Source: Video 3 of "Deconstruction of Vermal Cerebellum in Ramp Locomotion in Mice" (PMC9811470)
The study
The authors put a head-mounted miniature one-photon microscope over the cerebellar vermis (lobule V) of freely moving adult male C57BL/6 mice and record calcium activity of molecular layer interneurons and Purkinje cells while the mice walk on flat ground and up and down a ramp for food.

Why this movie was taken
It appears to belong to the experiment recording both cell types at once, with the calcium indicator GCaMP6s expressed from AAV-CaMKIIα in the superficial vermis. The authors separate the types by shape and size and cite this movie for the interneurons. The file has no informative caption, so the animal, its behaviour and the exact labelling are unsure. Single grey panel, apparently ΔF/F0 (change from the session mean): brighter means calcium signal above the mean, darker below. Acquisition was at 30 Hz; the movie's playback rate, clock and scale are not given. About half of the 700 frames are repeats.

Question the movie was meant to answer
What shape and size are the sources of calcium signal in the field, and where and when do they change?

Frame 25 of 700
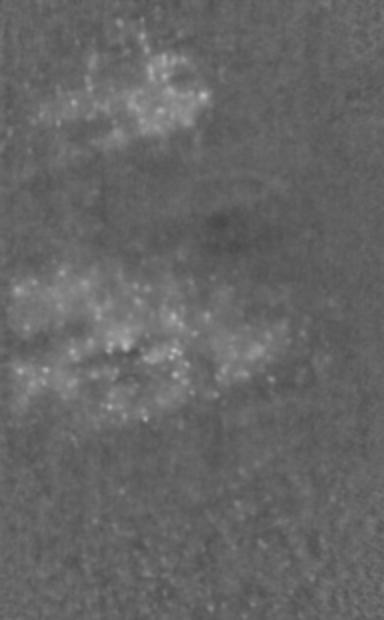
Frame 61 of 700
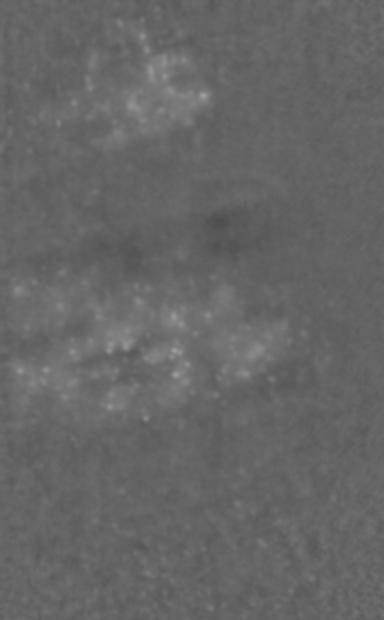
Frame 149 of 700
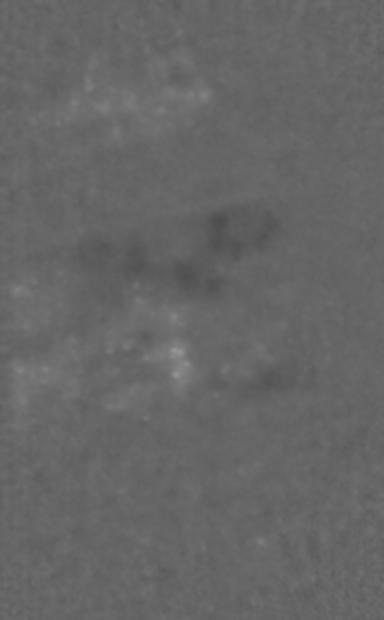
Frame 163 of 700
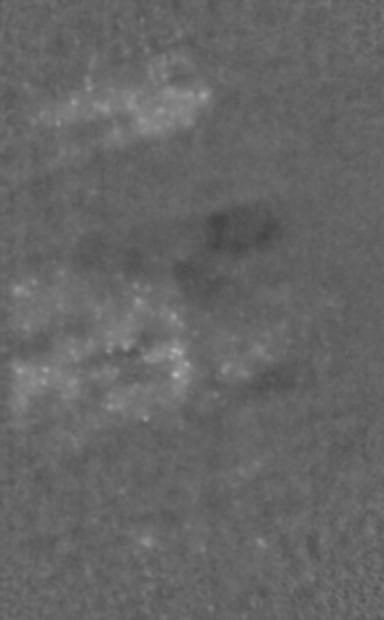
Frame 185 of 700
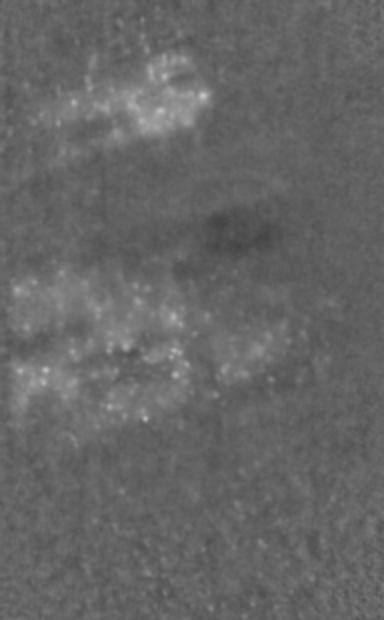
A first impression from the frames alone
Compact spots sink below the session mean when the active patches go quiet, and reappear in similar places in the second trough. Seen in frames: from about 80 to 149, soft compact dark spots appear left of and below the main dark area and under the right flank. They largely fill in by 185 and stay inconspicuous through the main event. A similar arrangement returns at 547-599 and is clearest at 599. The fixed frame average cannot explain this, because fading patches should push the rest of the field up, not down. Contrast loss is also unlikely, since it would bring dark tissue toward the mean. The spots look larger and softer than the bright sources. Inference: this may be a separate set of cells or dendrites whose tonic calcium falls below its session average in the quiet state, perhaps by inhibition or loss of drive. A slow local rise in blood absorption is the main alternative. Quiet spells may therefore be an organised network state and not just missing activity.

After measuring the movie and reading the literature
Dark spots mostly match the paper's other movie
In a movie of the mouse cerebellum, three of four blurred spots that turn dark in quiet spells match, frame for frame, places in the paper's Purkinje-cell movie that also turn bright, so they are probably ordinary signal sources below their own session average.

What cannot be tested comes first: there is no calcium-independent channel, raw fluorescence or vessel map, so the physical cause of the spots is inferred.

The dark spots are real. When the bright interneuron patches quieten, four compact areas become dark: three above the large patch and one under its right flank. All four places are dark again in the second trough. Boxes of the same size elsewhere never fall as far from the movie's start, although a second reference window gave no clear separation. The movie pins every frame's mean, which lifts background in quiet spells and cannot make these dips. The spots darken at different times. Measured against their close surround, only two of four become brighter than it in the main event.

Video 2, which the paper cites for Purkinje cells, explains most of this. It is the same segment of the same recording, locked frame by frame. In three of four spots, the fast fluctuations match at the same place, and the match survives removal of the surround, the patches and a global texture signal (0.34, 0.86 and 0.73). The right-flank spot fails this test (-0.10) and stays unexplained. In Video 2 the three matched places swing from dark to bright, and they rise faster than they fall, as a calcium indicator would. A caution: the persistent main dark area also matches between movies without ever brightening, so matching alone does not prove calcium. I infer that the two files are separations of one mixed recording, as in Figure S8B, with some signal shared.

The sign then needs no special biology. The authors divide by the session mean, and any source with large active episodes lies below that mean when silent. The first reader was right that these look like larger, softer sources. Inhibition and an organised quiet state are untested, and simple loss of activity is enough.

One side result was weakened by checking. Eight of 13 Video 2 sources move with the interneuron patch, which seems at odds with the paper's counter-balance. Yet only three of 13 keep a moderate correlation after the global signal is removed, and Figure S10 already shows a minority of Purkinje cells preferring the ramp. Shared light, focus or gain may explain the rest.

The nearest paper opened (PMC3411825) already reports interneuron activity and Purkinje dendrite co-activation that are lower at rest. Little is left as new, and I score the finding low.

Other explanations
1. Blood absorption or vessels. For: the persistent main dark area may be a vessel and behaves partly alike (matches between movies); no vessel map. Against for L1/L2: faster rises than falls and strong bright episodes in Video 2. 15%; the leading alternative for RF.
2. Focus, motion, gain or out-of-focus light. For: fixed texture in the inactive lower field tracks the patches (r=0.98) and, once it is removed, little is left of the spots' slow agreement with the patch (-0.23 to +0.46 over the L1 and L2 outlines). Against as sole cause: 3 of 4 spots keep fast local fluctuations after that control. 15%.
3. Active inhibition or tonic calcium pushed down in a quiet state (first reader). Against: in raw traces the spots go down with the patches (0.90-0.94 for L1/L2), so loss of activity is enough; inhibition itself is untested. 5%.
4. Frame average, contrast or compression. Rejected: background moves the other way and the dips exceed the box null.

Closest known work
PMC9811470 (source, opened): same recording. Separates the cell types and reports population counter-balance, with a minority of ramp-active Purkinje cells (S10). It does not account for below-mean spots.
PMC3411825 (opened, selected passages), nearest other paper: two-photon imaging in lobule IV/V; interneuron activity and Purkinje dendrite co-activation are higher in locomotion than at rest. Same: state-dependent activity that is lower at rest. Differs: head-fixed, synthetic dye, no dark spots.
PMC5172235 (abstract only): Purkinje dendrites get sustained excitation with variable inhibition in movement, so output goes either way.
PMC9205633, PMC8815790 (abstracts only): calcium movie extraction and background contamination.
Left as new: only the note that two files are one segment and share sources.

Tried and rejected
Registration by fine texture gave no clear positive peak (0.06-0.13; negative at zero shift) and dark-shape matching was broad; trace matching was used instead. Typical same-pixel fast correlation between movies is near zero (median -0.004). Of 7 hand-placed Video 2 boxes, 4 (a, b, c, e) have a best Video 3 pixel in place at 0.95-0.97, two (stripe, lower stripes) at 0.86 and 0.83, and d misses (0.52). Singular values did not prove a component reconstruction. Co-activity with the patch did not survive the texture control for L2 (-0.23 to +0.05), so my first-draft weight on it was lowered.

